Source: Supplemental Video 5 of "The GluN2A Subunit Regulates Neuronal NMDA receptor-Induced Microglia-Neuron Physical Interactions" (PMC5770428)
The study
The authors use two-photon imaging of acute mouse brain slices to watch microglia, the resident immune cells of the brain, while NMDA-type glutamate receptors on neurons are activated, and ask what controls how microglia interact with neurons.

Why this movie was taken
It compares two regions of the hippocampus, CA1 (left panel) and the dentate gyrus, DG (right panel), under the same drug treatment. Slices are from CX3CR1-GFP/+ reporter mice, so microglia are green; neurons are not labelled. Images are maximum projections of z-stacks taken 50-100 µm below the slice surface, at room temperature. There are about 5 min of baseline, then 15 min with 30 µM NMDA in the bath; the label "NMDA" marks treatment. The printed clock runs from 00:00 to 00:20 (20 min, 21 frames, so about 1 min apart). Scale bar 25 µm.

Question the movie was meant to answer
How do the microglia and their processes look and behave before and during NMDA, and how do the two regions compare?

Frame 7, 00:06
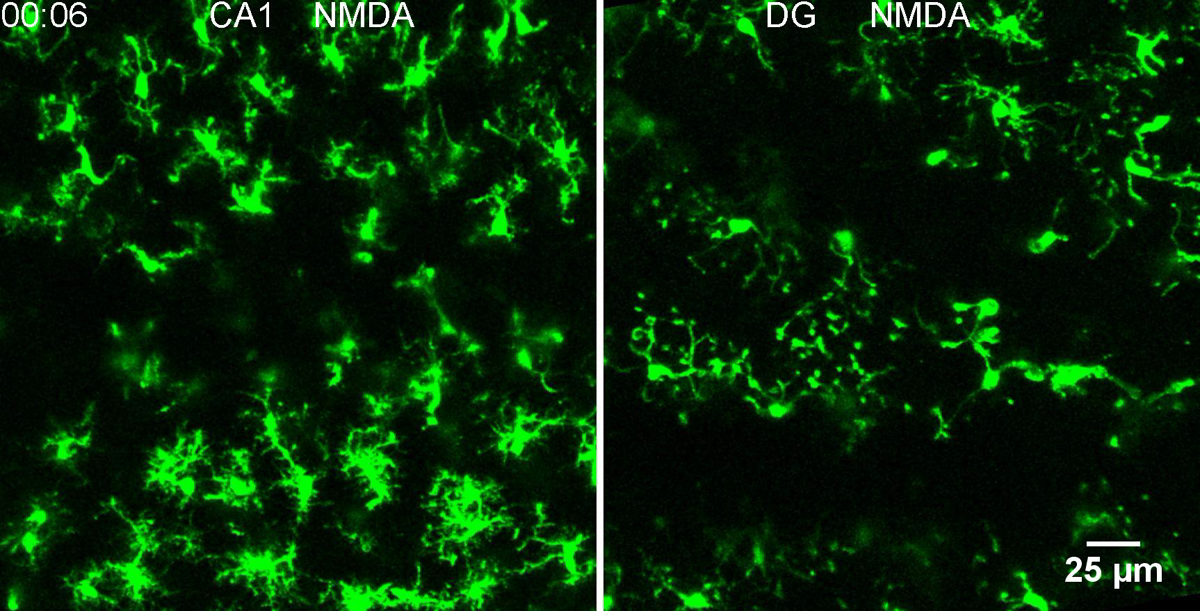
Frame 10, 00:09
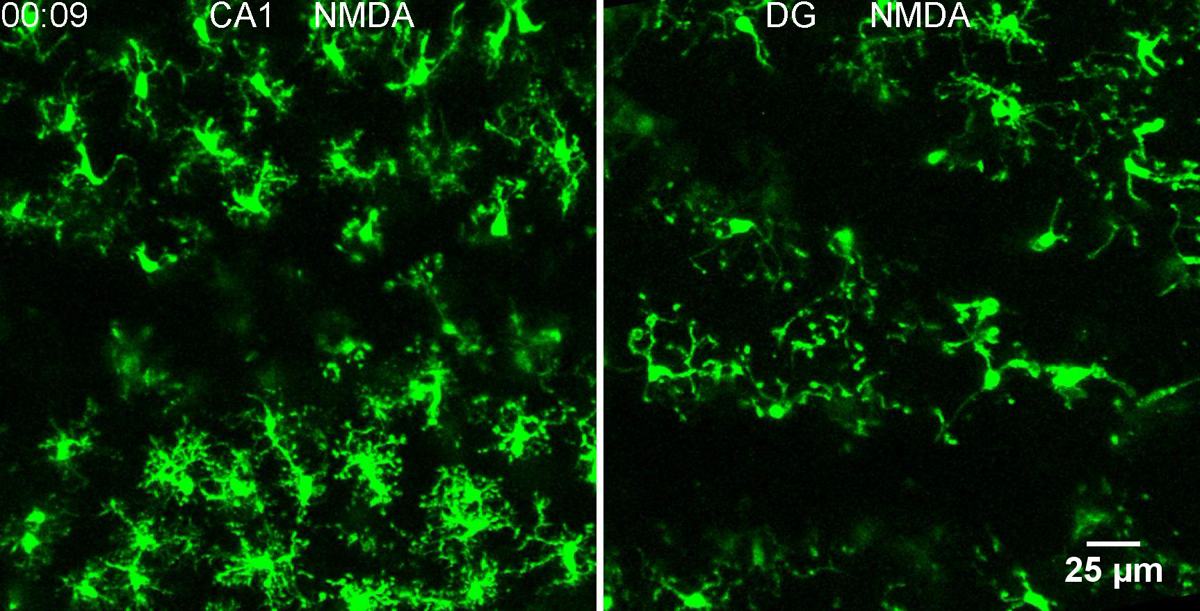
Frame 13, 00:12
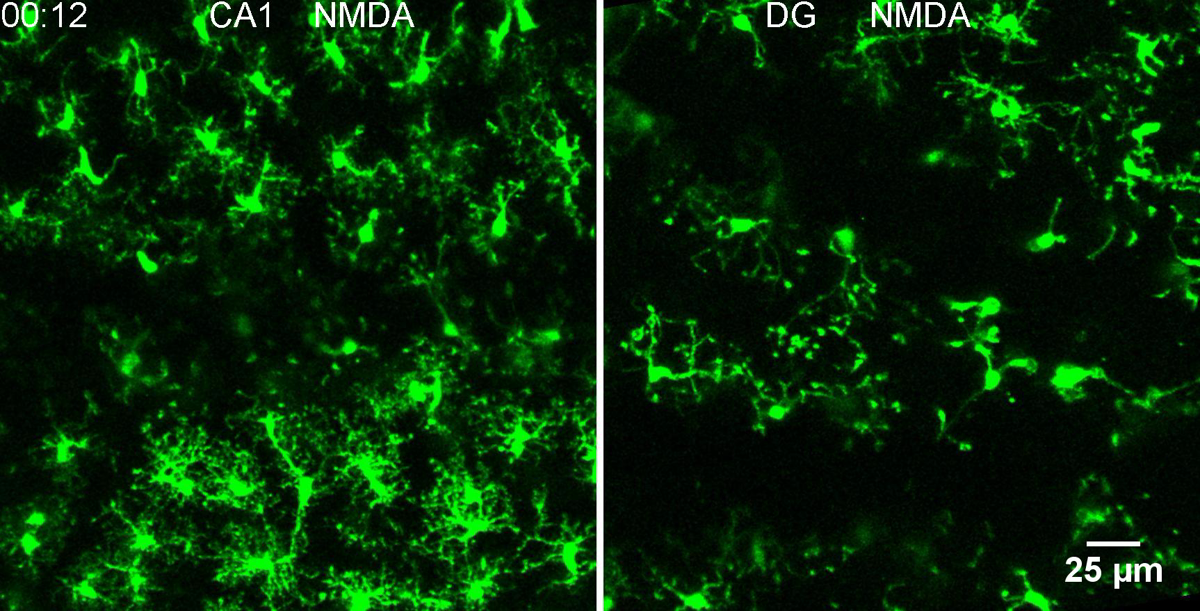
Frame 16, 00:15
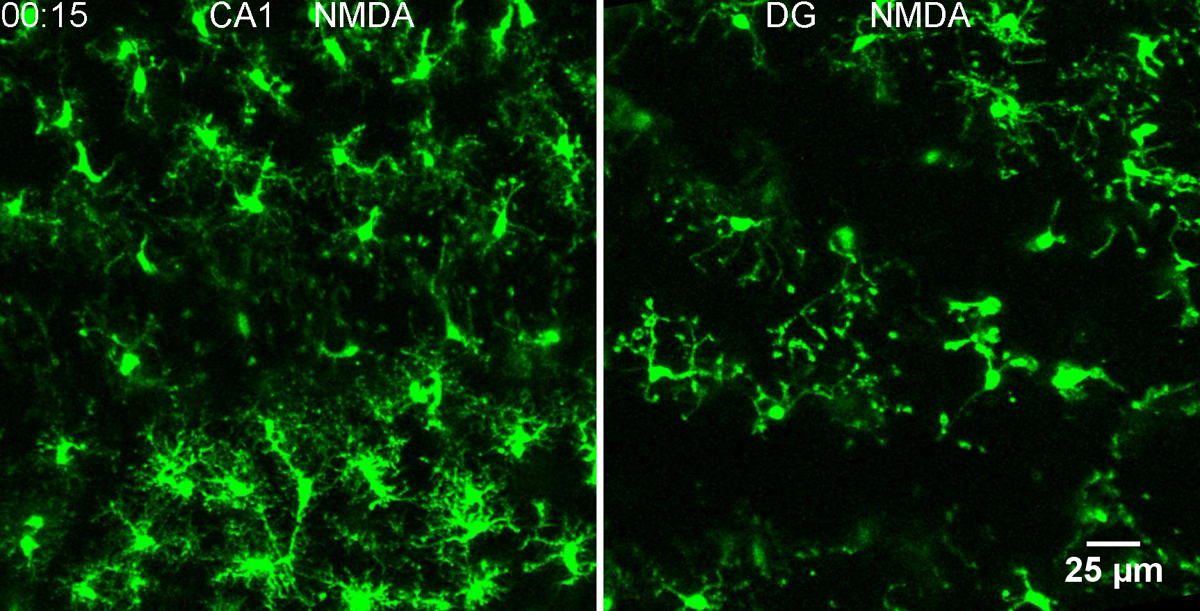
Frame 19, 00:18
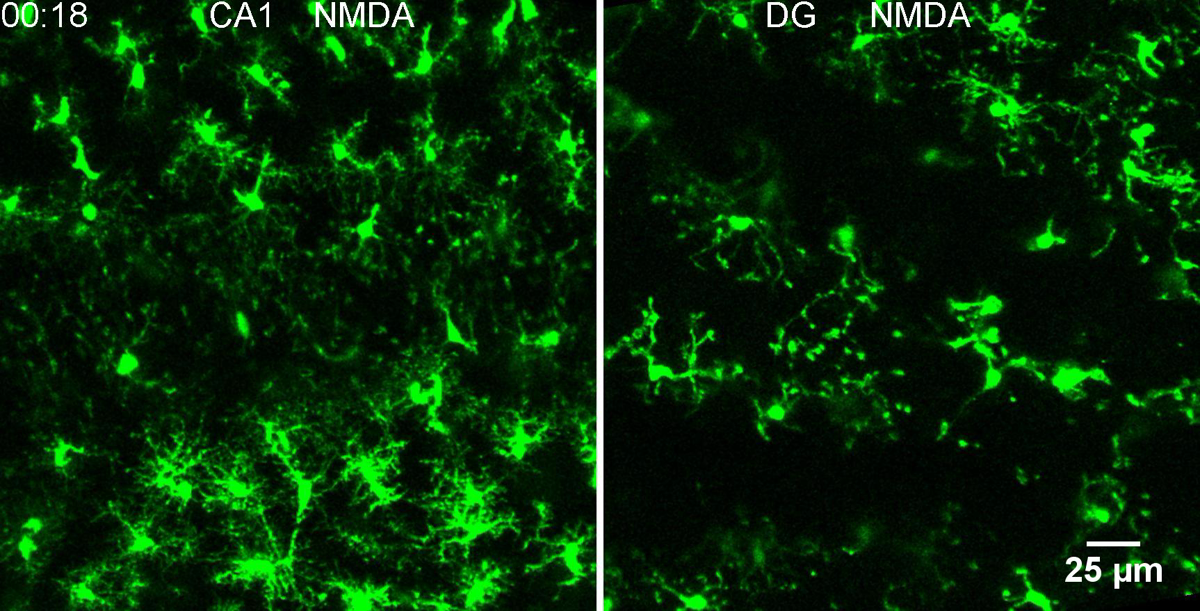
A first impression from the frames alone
The same NMDA exposure drives population-wide process outgrowth in CA1 but only piecemeal remodelling in DG. Seen: from frame 8 CA1 microglia on both sides of the sparse band change together, and by frame 13 their arbors are wider and finer. DG cells keep remodelling one by one with no step at the label. DG processes clearly move, fold and extend throughout, so immobility does not explain the difference. Established: in other work, NMDA-activated neurons draw microglial processes through ATP and P2Y12. Inference: the block in DG is either upstream (less neuronal ATP release) or in the sensing step. The beaded or bulbous DG baseline could also mean these cells are already in a responding or stressed state.

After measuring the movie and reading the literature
NMDA makes CA1, not dentate, microglia extend
During the same NMDA bath, most CA1 microglial territories (39 of 56) gained process area within a few minutes, against 7 of 28 in the dentate gyrus, which kept remodelling as before; the source paper already states and plots this regional difference.

The contrast is real, with narrower wording. In the NMDA movie, 39 of 56 CA1 territories gained process area by frames 12-14, against 7 of 28 in DG, where 6 lost area; in the baseline null the counts were 0 of 56 and 3 of 28. CA1 movement steps up at frames 7-8 (turnover 0.14 to 0.18, then 0.22-0.24), but net growth starts later, at a median of frame 11. Bulb-tipped processes come first, then a finer mesh entering the cell-body band. DG processes fold, extend and retract throughout, with no step at the label.

Several measurements go against a clean split. Seventeen of 56 CA1 territories did not gain. DG creeps upward, and 13 of 28 territories exceed the threshold by the end. Cumulative new territory ends equal in both regions. My DG cell-layer index was unusable. In the glutamate movie the early counts agree (36 of 49 against 12 of 33), but the late counts nearly converge (32 of 49 against 20 of 33), and its CA1 panel has a jump at frames 5-6.

Cause is not shown. DG microglia converge on a laser wound, which rules out complete failure of sensing. CA1 outgrowth needs GluN2A and is absent at P7. A weaker neuronal signal in DG is therefore the best account, but ATP and DG neuronal responses were not measured, there is no vehicle movie, and a wound is a stronger cue than bath NMDA. An already altered DG state has limited support: baseline persistence is lower in 3 of 3 DG panels (0.55-0.65) than in 7 of 7 mature CA1 panels (0.67-0.83). Sparse fields, overlap between tiles and the stable but unresponsive NVP field (0.76) weaken it.

All of the main finding is in the source paper: Fig. 5 plots 1.89 against 1.1 for NMDA and 2.83 against 0.99 for glutamate; the Video 5 legend says it; the upstream-versus-sensing fork and the laser test are its own argument. Fig. 4c even shows that stratum oriens falls while the pyramidal layer rises, matching the exceptions at the top edge. Searches and three other opened papers gave no closer regional comparison.

Conclusion: a known, replicated result. What remains is a weak, confounded hint about baseline state in DG; matched ADP puffs and ATP imaging in one slice would decide it.

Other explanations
1. Complete failure of sensing in DG: contradicted by laser convergence; 3%. A partial sensitivity difference (fewer P2Y12 receptors, faster ATP breakdown) is untested; 12%.
2. DG cells already in a responding or slice-stressed state that occludes the response. For: DG processes are bulb-tipped and less persistent at baseline (4-min/1-min overlap ratio, top-hat mask: DG 0.65, 0.55, 0.61 in 3 of 3 panels; mature CA1 0.67-0.83 in 7 of 7 panels; P7 0.50). Against: the NVP field is stable (0.76) and still does not respond, DG answers a laser wound, and DG tile medians overlap CA1 (Video 7 DG 0.62, IQR 0.44-0.71; CA1 0.69, IQR 0.63-0.82). 12%.
3. Artefact (drift, gain, sparse field, bath exchange): no global drift or brightness step at CA1 onset, NVP blocks it, and the paper plots 4 slices each; no vehicle movie exists. 3%.

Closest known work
Nearest: PMC5770428, the source paper (opened): same result, replicated, plotted and interpreted in the same way. Left over as new: only per-cell counts, onset timing and the baseline-motility comparison.
PMC4881984 (opened, passages): two-photon motility of DG microglia in acute slices after kainate, and NMDA excitotoxicity in slice cultures; no CA1-versus-DG acute NMDA extension in those passages.
PMC11208608 (opened, passages): slicing itself changes microglial phenotype through P2Y12 and CX3CR1; bears on the stressed-baseline rival; no DG-versus-CA1 comparison seen.
PMC4379915 (opened, passages): ATP-directed process extension in developing hippocampus; no regional comparison seen.
PMC6498419 and PMC6700820 (abstract openings only): motility and P2Y12 in hippocampal microglia. The original NMDA papers (source refs 17, 18, 26) were not retrieved.

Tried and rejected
Cumulative new territory: ends equal in both regions, so not a usable contrast. DG cell-layer index: truncated in a check, rerun; the NMDA band is almost empty (0.9%) and the glutamate band falls to 0.57 before recovering to 0.85, so neither is reliable. Tissue swelling as a neuronal readout: CA1 expands late (3.35/1.98% and 2.46/2.54%), but glutamate DG stretches from baseline on (1.29% in x at frame 6, 2.96% at frame 20) and fit quality falls to 0.65-0.73; not claimed. DG stabilising under drug: persistence rises in glutamate DG, but P7 does too and the trend starts in baseline. DG onset frames are scattered (8-14 IQR), but a territory threshold also triggers on ordinary motility, so they are not read as responses.

